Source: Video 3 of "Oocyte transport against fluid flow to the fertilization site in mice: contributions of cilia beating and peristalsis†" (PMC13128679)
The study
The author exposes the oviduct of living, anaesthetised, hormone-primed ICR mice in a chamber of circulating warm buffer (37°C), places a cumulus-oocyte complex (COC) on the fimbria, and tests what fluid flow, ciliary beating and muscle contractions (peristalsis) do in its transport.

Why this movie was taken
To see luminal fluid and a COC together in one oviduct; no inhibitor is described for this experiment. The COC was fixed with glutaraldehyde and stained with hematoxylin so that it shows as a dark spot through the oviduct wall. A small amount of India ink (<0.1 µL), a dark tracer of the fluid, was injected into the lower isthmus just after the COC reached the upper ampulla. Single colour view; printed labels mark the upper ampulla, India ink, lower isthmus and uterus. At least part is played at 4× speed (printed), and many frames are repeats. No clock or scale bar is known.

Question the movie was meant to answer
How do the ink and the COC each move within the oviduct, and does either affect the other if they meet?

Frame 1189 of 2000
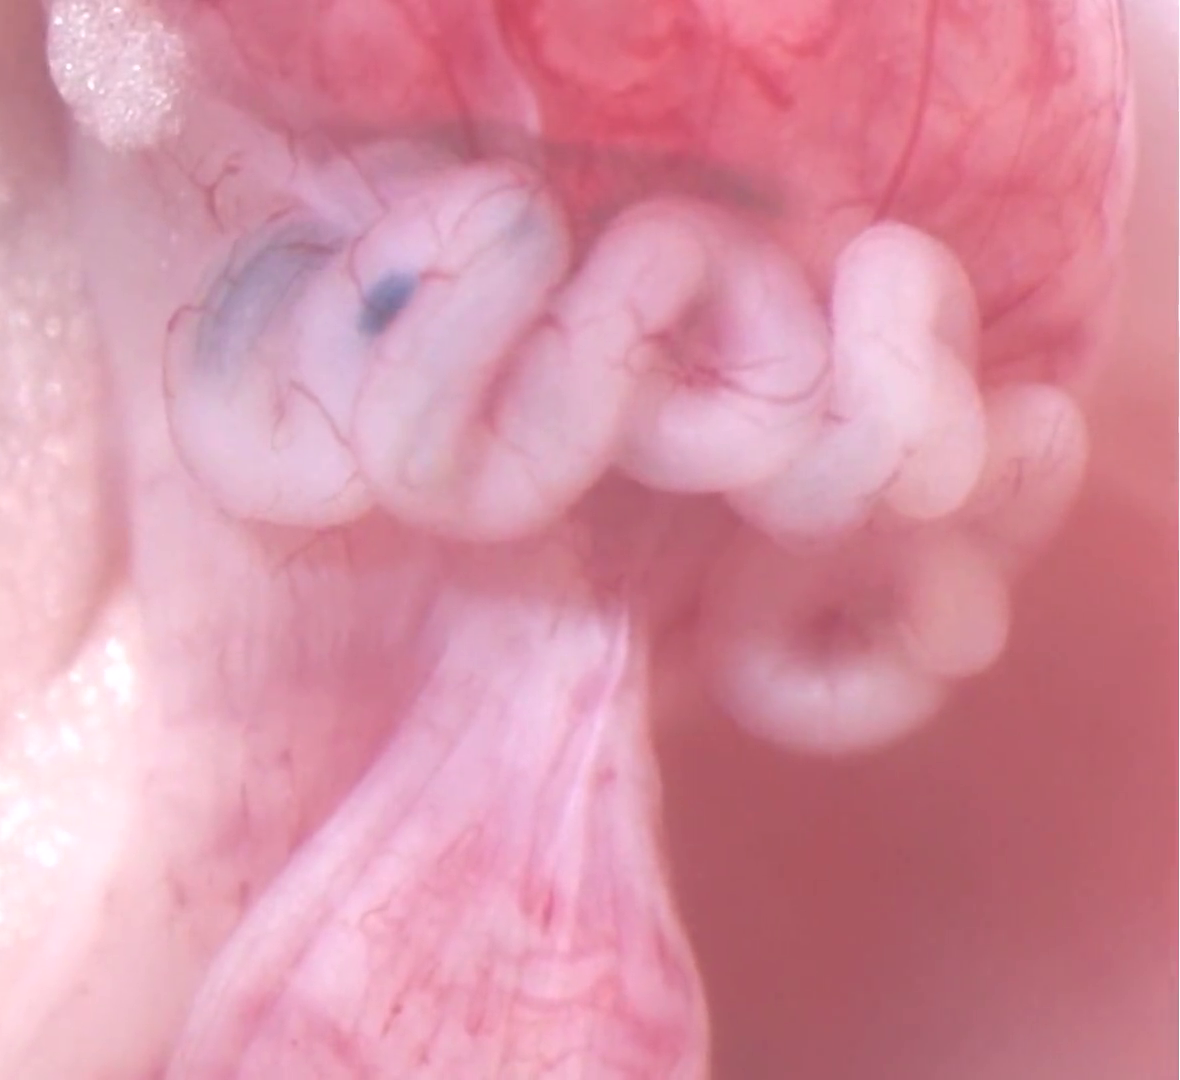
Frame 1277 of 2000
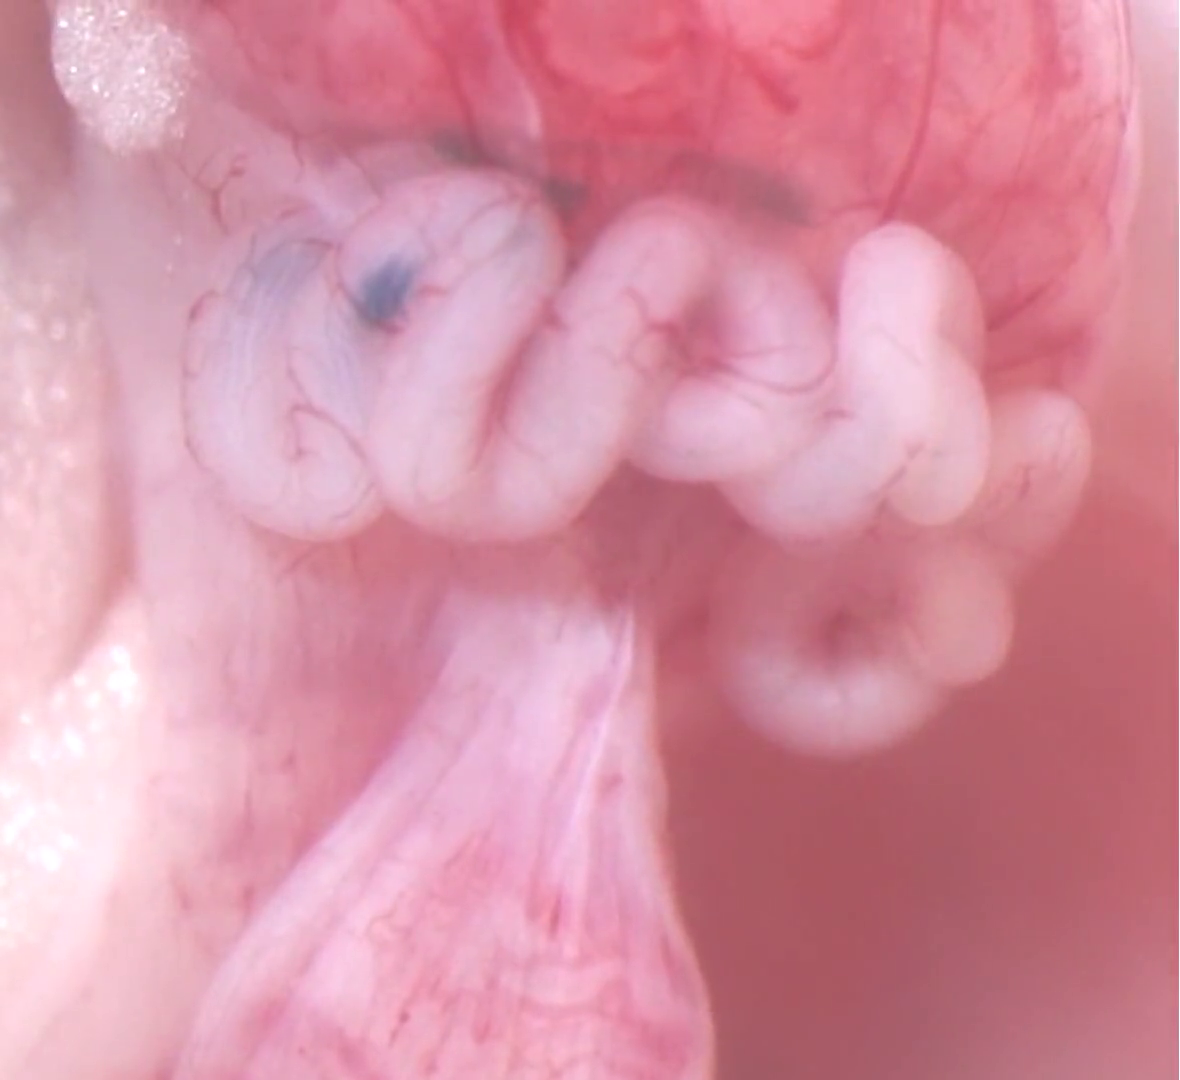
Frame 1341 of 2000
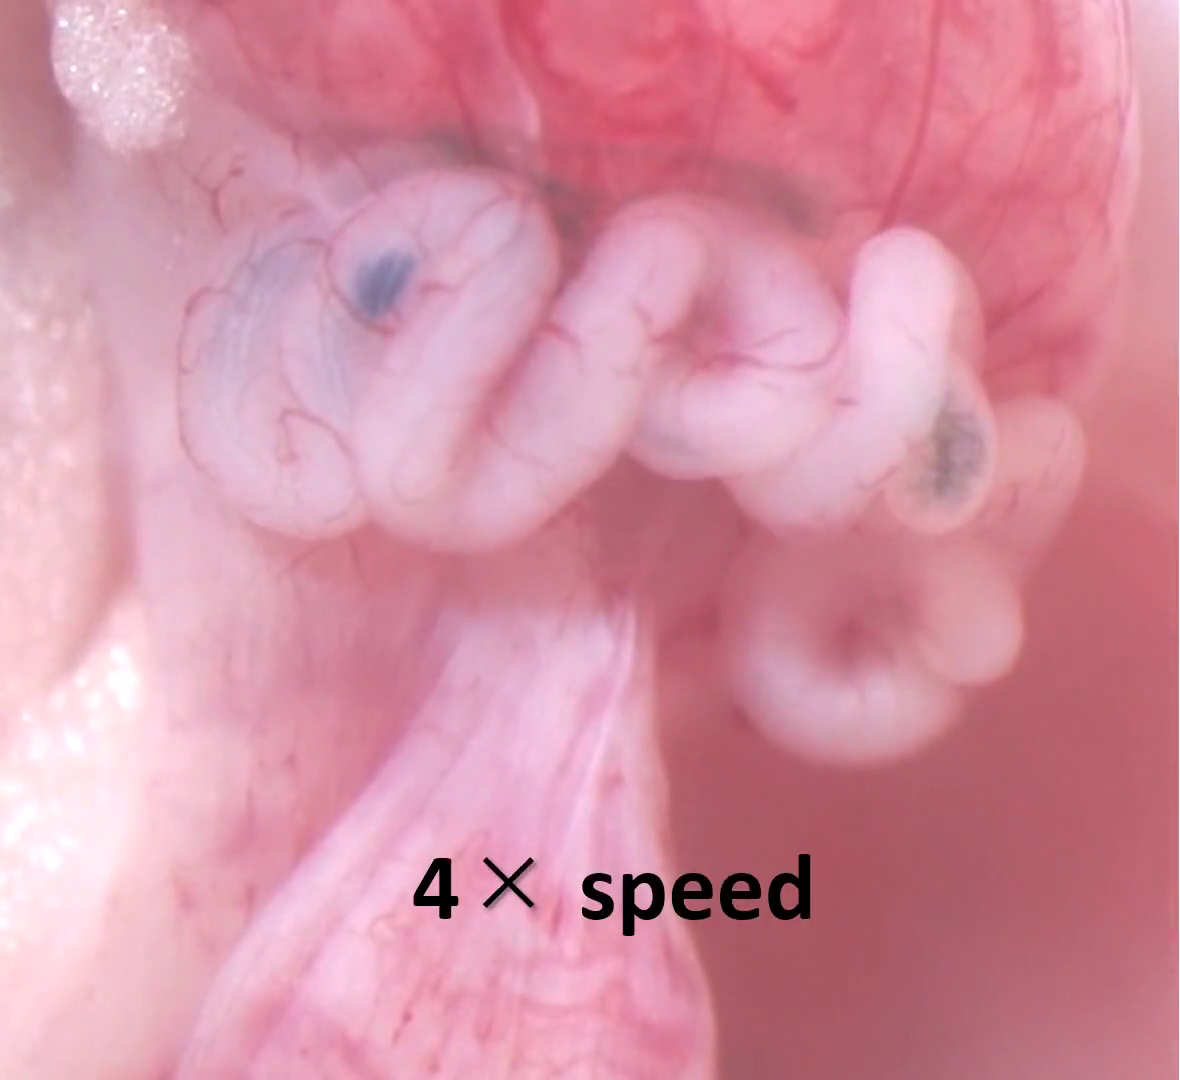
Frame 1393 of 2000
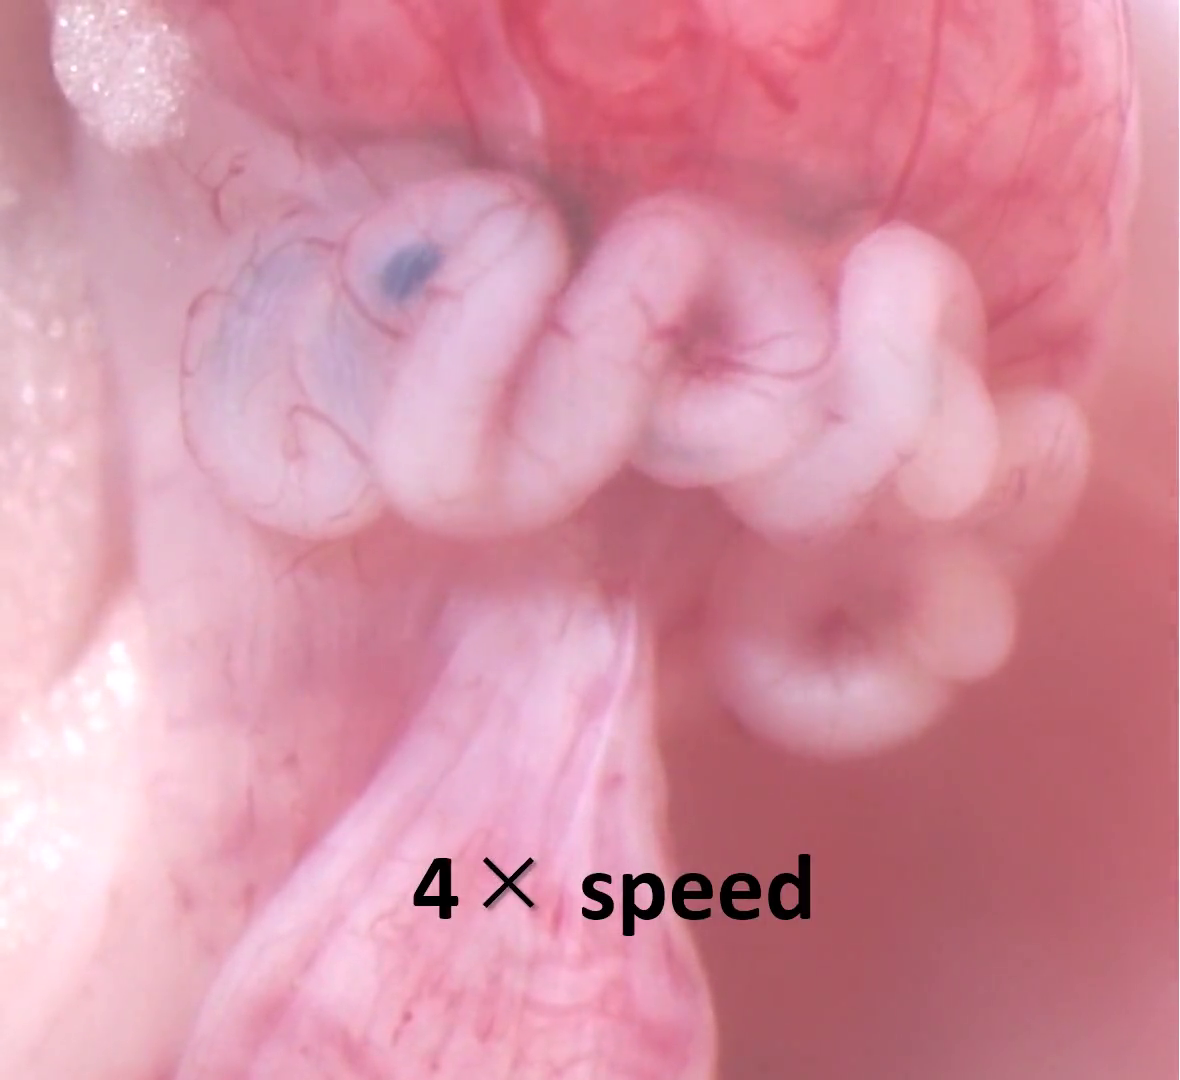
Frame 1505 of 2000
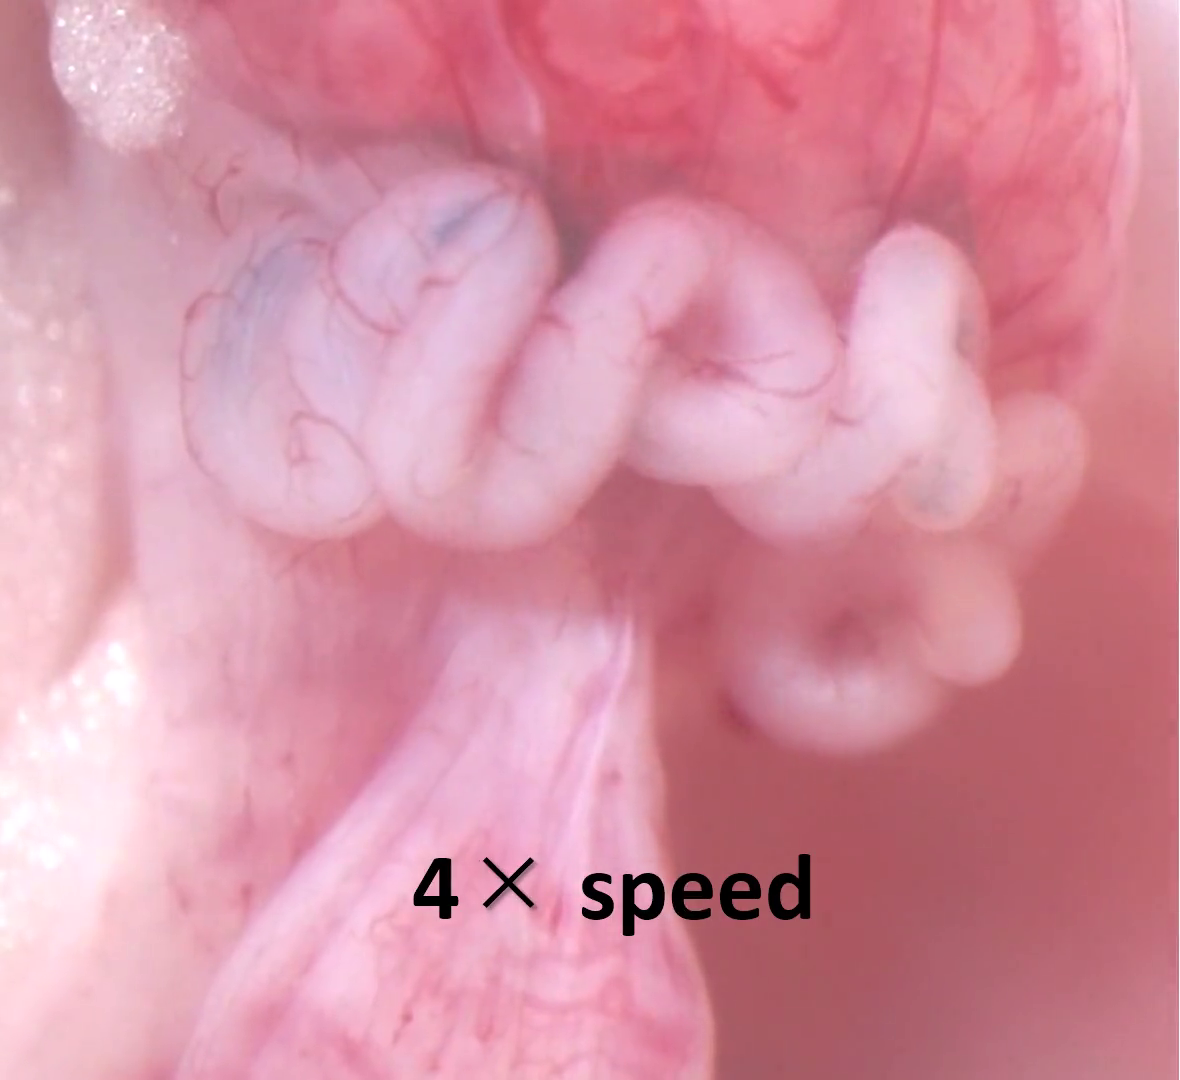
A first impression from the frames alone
Some of the COC's larger uterus-ward steps coincide with contractions that wash ink ovaryward. Seen: around 1189, in 1505-1545 and near 1825-1841, the notes record COC advances during contractions that clear the outer coil toward the ovary. Inference: a squeeze could press the cumulus against more cilia, loosen it from a fold, or reshape the turn, while cilia set the direction. Muscle would then aid egg transport even though its fluid flow opposes it. There are few events, and tissue deformation can mimic a step, so this is a lead, not a demonstrated mechanism.

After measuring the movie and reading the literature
Egg jerks forward in squeezes; gain unproven
In one mouse oviduct the egg complex tends to jerk toward the uterus around muscle squeezes that wash fluid the other way, but after correcting for wall movement only one of eight squeezes leaves a clear lasting gain, so help from muscle is not shown.

Around ovulation the mouse ampulla does two opposed things: muscle waves sweep fluid toward the ovary while cilia carry the cumulus-oocyte complex (COC) toward the uterus. The first reader saw some larger uterus-ward steps fall during the squeezes, and suggested that squeezing helps.

Three needed tests could not be completed: contraction timing at the COC's own site, correction for depth, and a repeat in another normal oviduct. Everything below is one oviduct and eight contractions.

The coincidence is there. I tracked the COC and read contractions from the outer coil, which held no COC. Uncorrected, the COC moved faster around a contraction than in its flanks in 7, 8 and 6 of 8 events, depending on the window. The largest lasting step, frames 1397-1421, was not in the reader's list.

The wall moves too. Using surface vessels with the COC's colour removed, I corrected for local tissue strain. The count falls to 6, 5 and 6 of 8, and many differences lie within the 10-15 pixel jumps of the corrected track. The reader's first example shrinks from 30 to 14 pixels, and its overall rate (19.9 pixels per 100 frames) matches the contraction-free rate before it (21.4), though it exceeds the rate after it (11.7). The step near 1830 lies where the tube turns in depth. Only 1410 keeps a clear lasting gain; 1534 keeps a weaker one, after partial recoil. Against random windows the corrected mean is not significant (p=0.13 to 0.80); the uncorrected 4x part reaches 0.026 in one window. The two comparisons are confounded in opposite ways, by recoil in the flanks and by the COC slowing at the turn, so they do not settle the matter.

The controls, one oviduct each, lean against a needed role for muscle. With nicardipine the COC still travels, in bursts. With cilia stopped it swings with almost no net movement, though those swings may include breathing. The paper reports no significant transit difference with nicardipine and no forward progress with orthovanadate.

The source paper already describes pendulum movement matching contractions, marks it in Figs 1D and 3C, and gives muscle an indirect role in keeping the COC against the folds. Fig. 2 shows Video 3 only as stills. What is left is a count, not a mechanism.

My conclusion (inference): ciliary drive plus a contraction-linked swing is likeliest, about 55%. Real help from some contractions stays open at roughly one in four.

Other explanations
1. Contraction truly aids ciliary transport (about 27%). For: the flank counts above; 1410 and 1534 squeeze the COC to a thin slit; 41% of progress to frame 1557 falls in 32% of time. Against: random-window test not significant after correction; 1 clear event of 8; transit time with nicardipine 117 s (63-143, n=5) vs 139 s (34-222, n=6), no significant difference. A small local effect is not excluded.
2. Projection or outline change at the depth turn (about 12%): probably affects 1534 and the five later events. Against for 1410: the kymograph band itself shifts and stays shifted.
3. Direct uterus-ward push by peristalsis (about 3%): ink in the same waves goes ovaryward; the paper reports no forward progress with contractions but no cilia beating.
4. Breathing jerks (about 3%): brief and regular, whereas the washes are longer and sparser.

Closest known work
PMC13128679 (opened, passages and figures) is the nearest: same contraction-linked pendulum movement with net transport by cilia, and an indirect role for peristalsis. What is left as new is only the per-contraction, tissue-corrected count in Video 3 (1 clear lasting step of 8), which is a measurement and not an established mechanism. It cites Dixon et al. (progression lost without contraction in isolated mouse ampulla) and Halbert et al. (transport without contraction in rat and rabbit), known here only through its text. PMC4450483 (progesterone and oocyte-cumulus transport) and PMC4538602 (in vivo oviduct cilia mapping) were seen in search listings only, not opened. Four searches found no direct match; they cover titles and abstracts of open papers only.

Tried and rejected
First COC track followed tissue and first movie-4 track likewise; both redone. My earlier wording that the jerks 'mostly recoil' is withdrawn: recoil is partial at two events and absent at the largest. Direct propulsion by peristalsis rejected on ink direction and the paper's vanadate result. Limits: one oviduct, eight events, every fourth frame, 2D projection, several windows tested without multiple-testing correction, random-window null confounded by the COC slowing at the turn, flank comparison confounded by recoil.

